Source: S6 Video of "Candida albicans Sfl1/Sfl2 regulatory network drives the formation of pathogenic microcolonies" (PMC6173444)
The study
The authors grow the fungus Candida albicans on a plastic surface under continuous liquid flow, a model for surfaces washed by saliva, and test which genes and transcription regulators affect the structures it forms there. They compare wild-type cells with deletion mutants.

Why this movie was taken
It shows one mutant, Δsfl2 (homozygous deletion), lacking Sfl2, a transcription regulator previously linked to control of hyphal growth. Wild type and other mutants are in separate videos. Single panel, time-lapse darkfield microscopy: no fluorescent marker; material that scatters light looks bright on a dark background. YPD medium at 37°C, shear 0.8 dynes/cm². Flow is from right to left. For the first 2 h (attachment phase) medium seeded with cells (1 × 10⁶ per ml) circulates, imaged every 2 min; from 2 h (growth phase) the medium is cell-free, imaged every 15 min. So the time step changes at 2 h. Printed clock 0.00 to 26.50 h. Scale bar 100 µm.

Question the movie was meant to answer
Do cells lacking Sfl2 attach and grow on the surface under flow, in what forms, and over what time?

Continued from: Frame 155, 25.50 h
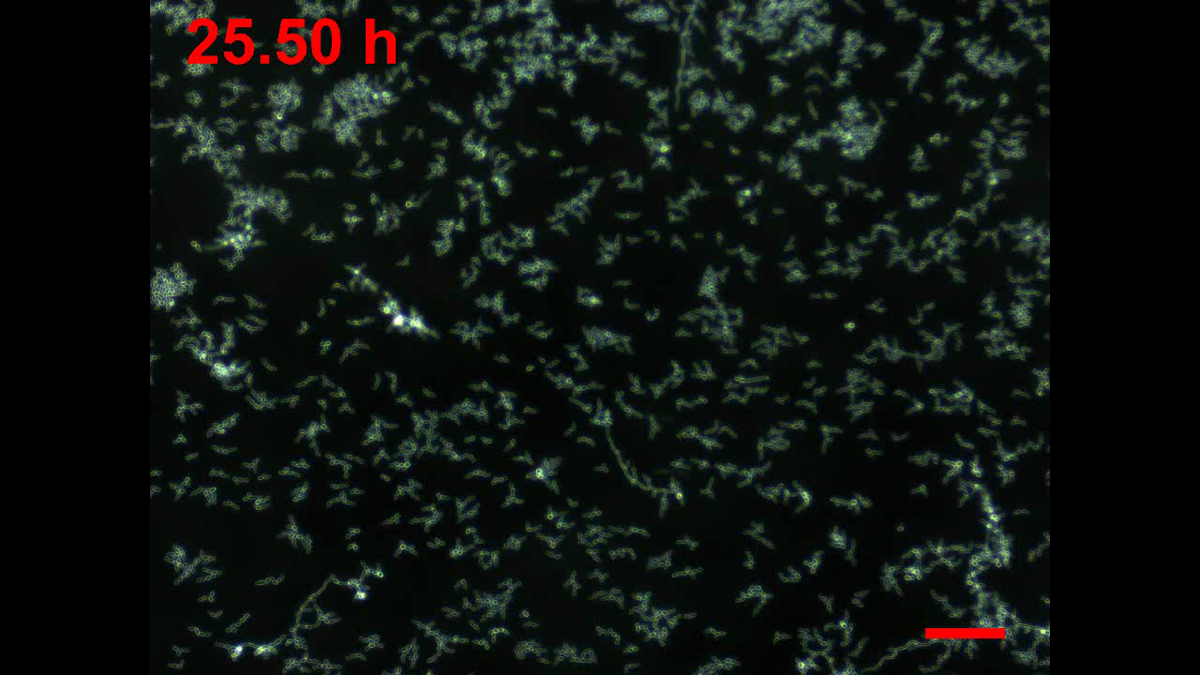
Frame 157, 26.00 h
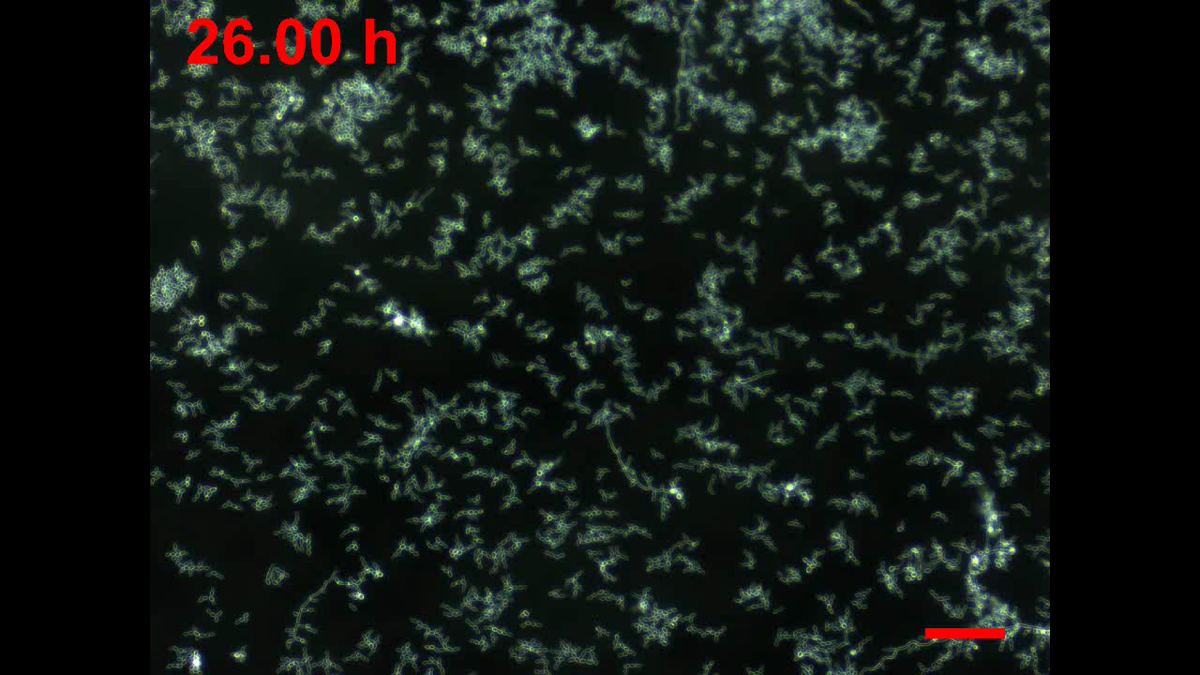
Δsfl2 colonies exchange some cells until 25.75 h, then mostly hold and thicken, so they are back in a phase where growth outweighs loss. Passing-cell streaks seen at 25.75 h are no longer evident at 26.00 h, and most chains keep their sites across that step while filling in modestly, as budding would do. The left-edge colony stays compact and slightly larger, and the rounded upstream-half cluster becomes denser again.

Losses fall mainly on raised cells. By 25.75 h the bright lobe below the upper downstream cluster was gone, leaving a few short chains, and by 26.00 h the clump below the left-edge colony lost its bright mass. The lower downstream filament shed its bright downstream companions but kept its backbone, again fitting weak cell-cell cohesion above a firmer base.

The curved central filament persists with brighter rounded cells beside its mother cell, either buds or captures; its free end lies against a cluster, so further lengthening cannot be judged. The top-edge filament does extend, by about 20 µm in half an hour, while chains of rounded cells thicken along its sides. The network near the scale bar also carries more raised cells, probably the next candidates for shedding. Bare surface still separates many colonies.

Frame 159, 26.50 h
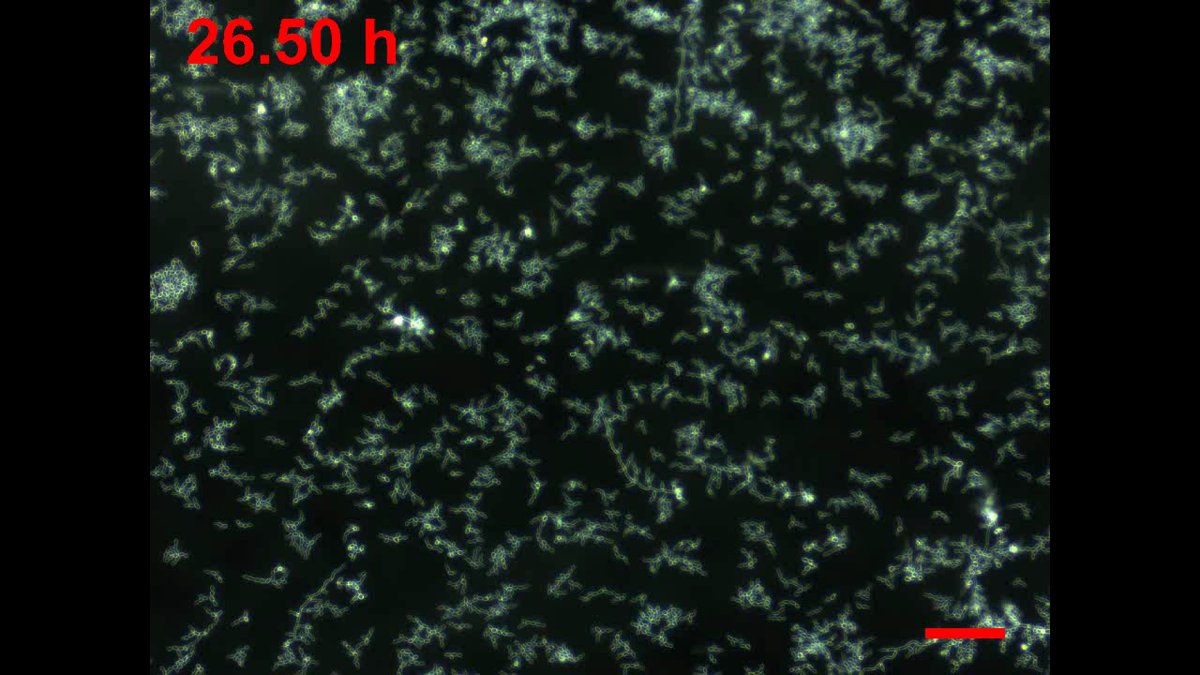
Δsfl2 colonies end the movie still exchanging cells, mainly in the first 15 minutes, after which most groups hold and thicken. By 26.25 h the linked network downstream of the curved filament had broken up, a bright clump in the lower downstream corner was gone, and ready-formed chains had landed, including one below the persistent bright clump that holds to 26.50 h. Losses also continue locally: the group below the left-edge colony is replaced by separate chains, one hooked, by 26.50 h.

The network near the scale bar has shed some raised cells but kept its attached chains, as I expected if cohesion among outer cells is weak. The left-edge colony stays compact, and the curved filament carries more rounded side cells, probably buds plus captures. The top-edge filament remains, with about 170 µm in view.

Over 26.5 h, then, cells lacking Sfl2 attach, bud and occasionally make filaments well over 100 µm long, but mostly form short chains and patchy colonies without a continuous mat. Repeated shedding, rather than arrested growth, probably limits biomass. In the paper's wild-type run, by contrast, far fewer but much denser colonies fringed with long filaments had formed by 26 h.

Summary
*Candida albicans* cells lacking Sfl2 colonise the plastic through a balance of capture, growth and shear-driven loss. About 14 groups had attached by 0.67 h, but nearly all were exchanged at 0.80 h and most of the newcomers were gone by 0.90 h. Thin extensions, probably germ tubes, were visible by 1.33 h and lengthened in anchored cells. After seeding stopped, groups peaked at about 32 at 3.25 h, then bursts of detachment left four at 5.25 h, one from 6.50 to 8.25 h and practically none at 8.50–8.75 h. Short groups landed again from 9.00 h, only about six by 11.00 h.

Groups then rose from about 20 at 15.50 h to roughly 100 at 18.00 h and 150 or more at 20.50 h. Many appeared ready-formed on bare surface, so capture of cells shed upstream probably drove the rise in number, while anchored groups thickened, probably by budding. To 26.50 h, bursts of detachment, often 0.75–1 h apart, alternated with reseeding and quieter growth. Cover still increased overall, ending as dense but patchy short chains and compact colonies with a few long filaments.

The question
Cells lacking Sfl2 attach and grow under flow: sparse attachment by 0.67 h, elongation by 2.00 h, an empty field at 8.50–8.75 h, recolonisation at 15.50–20.50 h and dense, patchy cover at 26.50 h. Forms include yeast-like cells, short budded chains, compact clusters and a few filaments, so Sfl2 is not strictly required for elongation. No continuous mat forms in this field.

The paper's other movies show the difference. Wild type attached about 220 groups by 0.67 h and 300 by 2.00 h, against about 14 and 28 here; it also lost many cells, but its survivors became dense colonies fringed with long filaments. Sparse founders alone do not explain the Δsfl2 outcome, because Δsfl1 also began sparsely and filled its field. Δefg1 attached well, then lost nearly everything and had not recolonised by 21.75 h. These are single runs, and equal seeding was not established. Septa and branching are not resolved well enough to distinguish hyphae from pseudohyphae everywhere.

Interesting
1. Colonies often lose raised cells but keep an attached base (22.25–23.50 and 26.00 h), which suggests that cell-cell cohesion is weaker than surface adhesion there. Confidence is moderate, because whole groups also leave together. Stepped shear on wild type and mutant, with adhesin expression measured or adhesins restored, would test it.

2. A few late filaments grow steadily: the top-edge one at about 33 µm/h from 21.75 to 25.75 h, reaching about 170 µm in view, and the curved one from about 70 to 150 µm between 23.50 and 25.50 h. That is at least as fast as hyphae measured at 37.5°C in another medium, about 0.42 µm/min [PMC7643834], so Sfl2 loss does not abolish tip extension. Most cells nevertheless form short chains, which fits a reported need for Sfl2 in hyphal maintenance at high temperature [PMC3744398]. I am confident of the mixture but not the cause. Single-cell lineage tracking with a hyphal reporter such as HWP1 would test it.

3. Detachment comes in shared bursts, and similar bursts 0.75–1 h apart occur in the Δefg1 movie and early in wild type, so the rhythm probably belongs to the flow setup; a bubble-like ring crosses this field at 1.20 h. What differs is that older wild-type and Δsfl1 colonies mostly ride through, whereas Δsfl2 loses mass in bursts to the end. Recruitment is fairly certain, and in this type of chamber new colonies are reported to come from cells detached upstream [PMC5715965]. Logging pressure and imaging upstream would test both.

